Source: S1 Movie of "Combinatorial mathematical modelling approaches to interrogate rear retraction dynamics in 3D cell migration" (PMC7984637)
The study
The authors combine three kinds of mathematical model (Boolean, differential equation and stochastic) with live imaging of A2780 human ovarian cancer cells to study how the back of a cell is pulled forward as it moves through 3D cell-derived matrix (CDM), a fibrous matrix laid down by other cells.

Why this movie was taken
The models treat signalling around caveolae (small mechanosensitive invaginations of the plasma membrane) as a single local domain, so the authors needed to look at caveolae in a moving cell over a time comparable with the models. A representative A2780 cell migrates in 3D CDM; no drug or knockdown is mentioned. Green is GFP-Cavin-1, a key component of caveolae; blue is BFP-Lifeact, which labels F-actin. Single panel, 22 frames, with a printed clock running from 0 to 210 min (about 10 min per frame if evenly spaced). No scale bar is visible and the microscope used for this movie is not stated.

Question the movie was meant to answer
Where is the Cavin-1 signal in a migrating cell, and does its distribution change over several hours?

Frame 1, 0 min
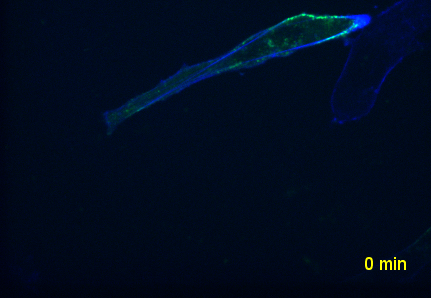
This A2780 cancer cell is stretched along the matrix as a spindle: a thick body joined to a long, narrow extension. To migrate in 3D it must extend its front and also pull its rear free. Earlier work on these cells in CDM proposed that low membrane tension at the rear lets caveolae form. These activate RhoA, which acts through ROCK1 and PKN2 to organise contractile actin, and the resulting retraction keeps rear tension low, closing a positive feedback loop. The movie tests whether caveolae hold a stable place for long enough to be modelled as one local domain.

Cavin-1, the coat protein that stabilises caveolae, is already polarised. It is densest along the membrane on both sides of the body toward its blunt end, while the extension carries only faint, scattered puncta. Some puncta inside the body may be internal pools or membrane above or below the focal plane. F-actin lines the cortex, runs as long cables into the extension and forms a dense cap at the blunt tip, just beyond the strongest Cavin-1. That end is probably the rear and the slightly splayed far tip the front, but only movement can confirm this. The neighbouring cell shows Lifeact with almost no GFP-Cavin-1, probably reflecting uneven expression.

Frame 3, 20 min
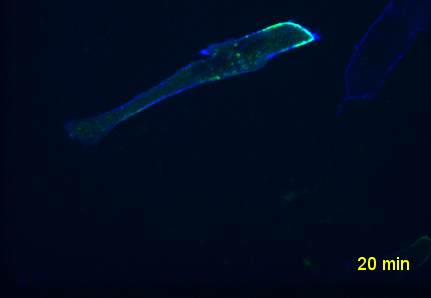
The cell is now migrating, and its direction confirms the earlier guess: the Cavin-1-rich blunt end is the rear. Over 20 min the rear advances steadily and somewhat farther than the front, so the cell shortens slightly, while the front fans into a broader, ruffled tip still poor in Cavin-1.

The rear also lets go of its neighbour. At 10 min the neighbour's edge was still drawn to a point at the actin-capped tip; by 20 min a clear gap separates them. The F-actin cap has shrunk to a small spike, and the long F-actin cables in the body and extension have thinned to faint strands, as if load along the cell had fallen, although they could have left the focal plane. Cavin-1 now forms a brighter, nearly continuous band around the rear edge, its signal at the pole up by about half and overlapping cortical actin. Releasing this tether probably lowered rear membrane tension, favouring caveola assembly, although membrane bunching or a focus shift could also brighten the band. Contractile actin is a plausible driver, but Lifeact cannot report force or RhoA activity.

Mid-body, an actin-tipped side protrusion has formed without comparable Cavin-1 enrichment.

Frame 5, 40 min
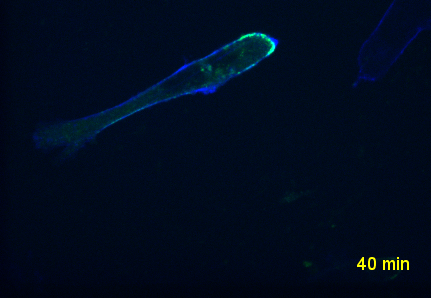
The cell moves forward while keeping its length nearly constant: the rear advances steadily, though a little slower than in the first 20 min, and the front extends at almost the same pace. The rear has covered a clear stretch of matrix, and the Cavin-1 domain has travelled with it, still at the trailing edge. This supports treating caveolae as one persistent local domain, although the movie cannot tell whether the same caveolae are carried along or are continually replaced.

The rear narrows and rounds, and the brightest Cavin-1 retreats from the flanks into a shorter cap. Low tension concentrated at the trailing pole could explain this, as could membrane gathering there. A small F-actin spike persists just behind the cap, perhaps a remaining attachment, while the last internal F-actin cables have nearly disappeared, leaving mostly cortical actin.

The front divides into broad, Cavin-1-poor lobes, probably testing different matrix fibres. Meanwhile the mid-body side protrusion is resorbed and an actin-rich bump forms on the opposite flank, also without a Cavin-1 cap, so F-actin enrichment alone does not predict Cavin-1 enrichment.

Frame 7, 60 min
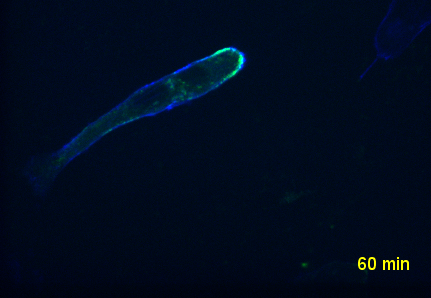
The cell is now turning. At 40 min its front was divided into lobes; by 50 min these formed a clear fork, and by 60 min a single fan remains on the side toward which the front half has bent. Probably the branch with better grip on matrix fibres won and the other was withdrawn, though the fibres are unlabelled. The rear keeps a steady pace, while the front mostly swings sideways, so the cell shortens slightly and its narrow neck widens, probably as cytoplasm moves forward.

The Cavin-1 domain stays at the trailing pole throughout, so steering does not disturb rear polarity. It spreads again along one flank and thins at one point near the tip, suggesting local rearrangement within a stable domain. The rear F-actin spike shrinks into a thin rim just outside Cavin-1, consistent with a last attachment being released. Internal Cavin-1 puncta stay clustered mid-body, perhaps a perinuclear pool.

The neighbour withdraws, leaving a thin actin-containing retraction fibre.

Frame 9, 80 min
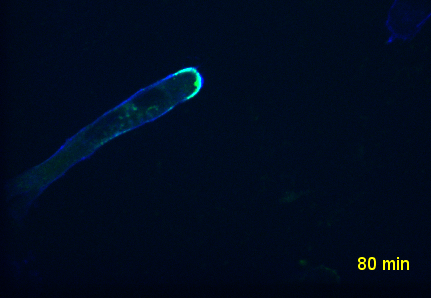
The rear speeds up as caveolar coat protein concentrates at its trailing pole. It retracts about 40% faster than over the previous 20 min and outpaces the front, so the cell shortens by roughly a tenth. At 70 min Cavin-1 still thinned near the tip; by 80 min it forms a bright, continuous cap that ends sharply on one flank and overlaps cortical F-actin more fully. The earlier gap was therefore a transient rearrangement within the domain.

Faster retraction alongside a denser cap fits the positive feedback model, in which caveolae and contraction reinforce each other, but cause and effect cannot be separated. Cavin-1 over the whole rear rises far less than at the pole, so gathering of existing membrane may contribute as much as new assembly. Cavin-1 clumps bulge inward from the cap, perhaps folded membrane or caveolar clusters. A small F-actin spot remains just outside the pole.

The front keeps its new course as a faint fan that begins to split again by 80 min, and the neck straightens and widens. Two dark ovals lie in line with Cavin-1 puncta between them; the rear one is probably the nucleus, and the other a second nucleus or a large vacuole. Weak Cavin-1 also lines the inner side of the bend, perhaps where membrane is slack.

The neighbour's retraction fibre shortens to a stub.

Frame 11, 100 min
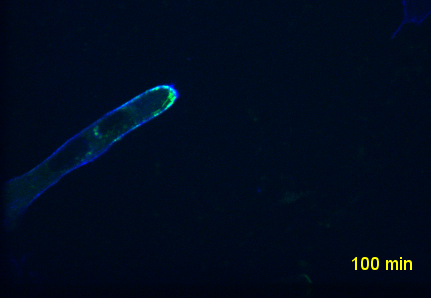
The rear slows while its Cavin-1 domain loosens. It retracts about a third more slowly than over the previous 20 min, without stopping. The bright cap breaks into patches by 90 min, and by 100 min it is a dimmer, punctate band reaching farther up both flanks, with Cavin-1 signal around the pole down by about a quarter. Polarity persists, but the domain's density and extent vary within tens of minutes.

Slower retraction with a weaker cap is what the feedback model would predict if rear tension rose and flattened some caveolae. Extra matrix drag could do this: F-actin spikes at the pole become more prominent. Lateral spreading or a focus change is also possible, and one such episode cannot show which change came first.

Cavin-1 also forms short parallel streaks just inside the pole. These may be membrane wrinkles in a contracting rear or caveolae aligned along actin, as reported on stress fibres in other cells, but no matching Lifeact cables are clear.

Both dark ovals remain in line with Cavin-1 puncta between and around them, the forward one now sharply outlined; the cell may be binucleate or contain a large vacuole. The front is clearly forked at 90 min, then reaches the field edge, so cell length can no longer be judged.

The neighbour's stub lengthens as its body withdraws, suggesting an anchored tip.

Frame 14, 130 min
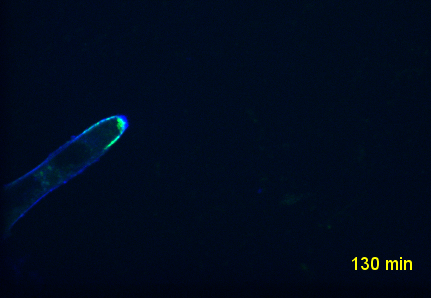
The rear picks up speed again, retracting about a quarter faster than over the previous 20 min, and its caveolar coat protein regroups within the same trailing domain. By 110 min the short Cavin-1 streaks have given way to a bright polar clump, which favours transient membrane folds over a lasting array along actin. By 130 min that clump, a sharply bounded stripe on one flank and a thinner beaded line on the other form separate subdomains. Total Cavin-1 signal at the rear does not recover and drifts down, so the clump reflects regrouping rather than a stronger domain. The rear thus regains speed without a denser cap, which argues against a simple link between the amount of Cavin-1 and pace. The caveolar region is persistent as a whole but patchy inside.

F-actin at the pole grows into a two-pronged cap, then rounds into a compact dome just outside the Cavin-1 clump. The prongs may be matrix attachments that were dragged and released, with the dome as collapsed, actin-rich membrane. Because the rear never stalls, any added drag was small.

Both dark ovals travel forward in the same order with Cavin-1 puncta between them, which fits two nuclei sharing a perinuclear pool, though without a nuclear marker a large vacuole remains possible.

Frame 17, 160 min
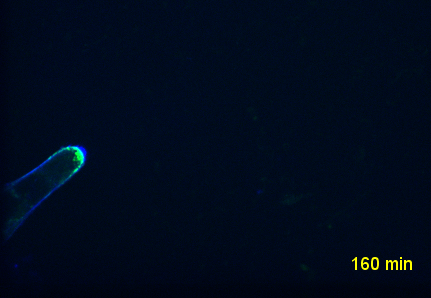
The rear retracts at an almost constant pace, and its caveolar coat protein reunites into a single domain. At 130 min Cavin-1 lay in separate subdomains. By 140 min the flank stripe nearly meets the polar clump, and by 160 min a nearly continuous cap wraps the pole, tapering into beads along both flanks where one side had ended sharply. The subdomains were therefore temporary states of one domain, which supports treating it as a single unit over hours.

The polar clump persists, sending short strands inward at 150 min before compacting. With little matching Lifeact, it is probably folded membrane rich in caveolae or clustered internal carriers, though membrane above or below the focal plane could look similar.

F-actin just outside the clump sharpens into a spike, then broadens into a crescent, perhaps another small attachment dragged and released without slowing the rear. Small actin bumps on the flanks smooth out. The Cavin-1 puncta ahead of the rear dark oval keep moving forward with the cell.

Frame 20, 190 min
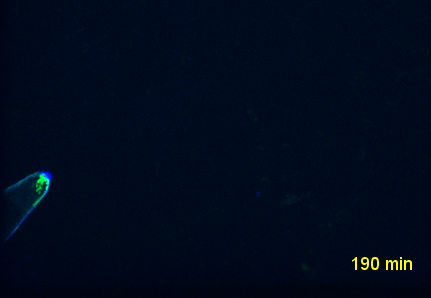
The rear keeps retracting, slightly slower than over the previous 30 min, and its caveolar coat protein stays at the trailing pole while shifting inward. At 170 min Cavin-1 beads still line both flanks, and the compact polar clump is already parted by a thin dark gap from the beaded membrane on one side. By 180 min the clump has loosened into granules, and by 190 min these reach deeper into the cell, with a wider gap separating them from a nearly continuous Cavin-1 line along that flank. On the other flank Cavin-1 has faded. The gap favours deep membrane folds or endocytosed caveolar carriers over a simple surface cap, although membrane outside the focal plane could look similar. In earlier work, electron microscopy of these cells found many caveolae near the rear membrane with no apparent neck, which could not be assigned clearly to surface or interior [PMC6863396]. The domain the models treat as one unit therefore persists, but probably includes both surface and internal pools.

The blunt rear narrows to a wedge, with F-actin drawn into a spike at its apex by 180 min and then rounding into a knob. This repeats the earlier spike-and-rounding pattern, consistent with another small attachment stretched and released without stalling the rear.

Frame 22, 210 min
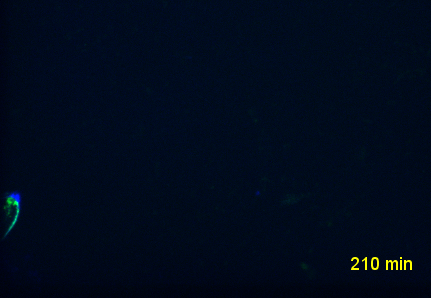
The rear keeps retracting and moves faster in the last 10 min, carrying its caveolar domain almost out of view. At 200 min the Cavin-1 granules stretch inward as branched strands, and one strand meets the flank line, closing the dark gap at that point. By 210 min the gap is open again, and the nearly continuous Cavin-1 line already present along the remaining visible flank has brightened, overlapping F-actin. This supports coexisting surface and internal (or deeply folded) pools that touch at least briefly in this image plane; a fold still joined to the surface would look like this, but exchange between the pools cannot be seen. Why the line brightens is unclear: slacker membrane could favour caveolae there, but the visible flank does not become measurably more bowed, and tension is not reported.

The F-actin knob broadens into a cap behind Cavin-1 without slowing the rear. Its persistence weakens my repeated attachment-and-release reading; a lasting contractile or collapsed cortex fits equally well.

Over 210 min, Cavin-1 stays at the trailing pole while rearranging within tens of minutes. One local domain is therefore a reasonable approximation that omits internal patchiness.

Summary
This A2780 cell migrates by extending a Cavin-1-poor front while its Cavin-1-rich rear retracts. In earlier work on these cells, low rear membrane tension favoured caveolae, which promote RhoA-driven contraction and keep tension low [PMC6863396]. Here only Cavin-1, F-actin and movement are visible.

At 0 min Cavin-1 lines both flanks near the blunt, actin-capped rear, which touches a neighbour. The rear separates by 20 min as long internal F-actin cables fade, and by 40 min Cavin-1 forms a compact polar cap. The front forks at 50 min and the cell turns by 60 min without losing rear polarity. The cap becomes continuous at 80 min, breaks into a punctate band by 100 min, splits into subdomains at 130 min and reunites by 160 min. From 170–180 min an inner clump and granules part from the membrane, beside a line along one flank that persists to 210 min.

The rear never visibly stalls, but its pace varies nearly twofold. It is fastest at 0–20 and 60–80 min and again in the last 10 min, and slowest at 80–100 and 160–200 min. The cell shortens by about a fifth by 80 min. F-actin persists just outside Cavin-1. The front reaches the field edge by about 90 min, so later front-rear coordination is unseen.

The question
Cavin-1 is concentrated at the trailing membrane throughout, with weaker puncta inside the body and little at the front while the front is visible. Its location relative to the cell is stable, but its fine distribution changes: flanks at 0 min, cap at 40 min, looser band at 100 min, cap with inner clump at 160 min, and granules plus a flank line from 180 to 210 min.

The movie answers clearly for rear localisation in this cell, and partly for distribution over time. It supports one local domain as an approximation, but it shows one cell, the front and then most of the body leave view, and Cavin-1 signal cannot distinguish assembled caveolae, folded membrane and internal carriers.

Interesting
1. Pace and Cavin-1 change together only some of the time. The rear speeds up by about 40% as the polar cap brightens (60–80 min) and slows by about a third as it loosens (80–100 min), as positive feedback would predict. Yet it speeds up again at 100–130 min while rear Cavin-1 keeps falling, and there is no consistent relation over the whole movie. The speed changes are secure, the link is not. Faster volumetric imaging with a tension probe and RhoA biosensor in many cells could test which signal leads.

2. Cavin-1 clumps extend inward late, with a thin gap from the flank membrane at 170 min that widens by 190 min and is briefly bridged by a strand at 200 min. The rear may fold or internalise surplus membrane as it contracts. Confidence is moderate for the inward shift and low for endocytosis. Surface-accessible membrane dye, correlative electron microscopy and photoconvertible Cavin-1 would separate folds from carriers and measure turnover.

3. F-actin repeatedly sharpens and rounds just outside Cavin-1 at the pole (notably 130–190 min). This could be small attachments releasing, or a lasting contractile cortex. The offset is clear, the cause uncertain. Labelled matrix, adhesion and myosin markers, and laser ablation of the cap could distinguish them.

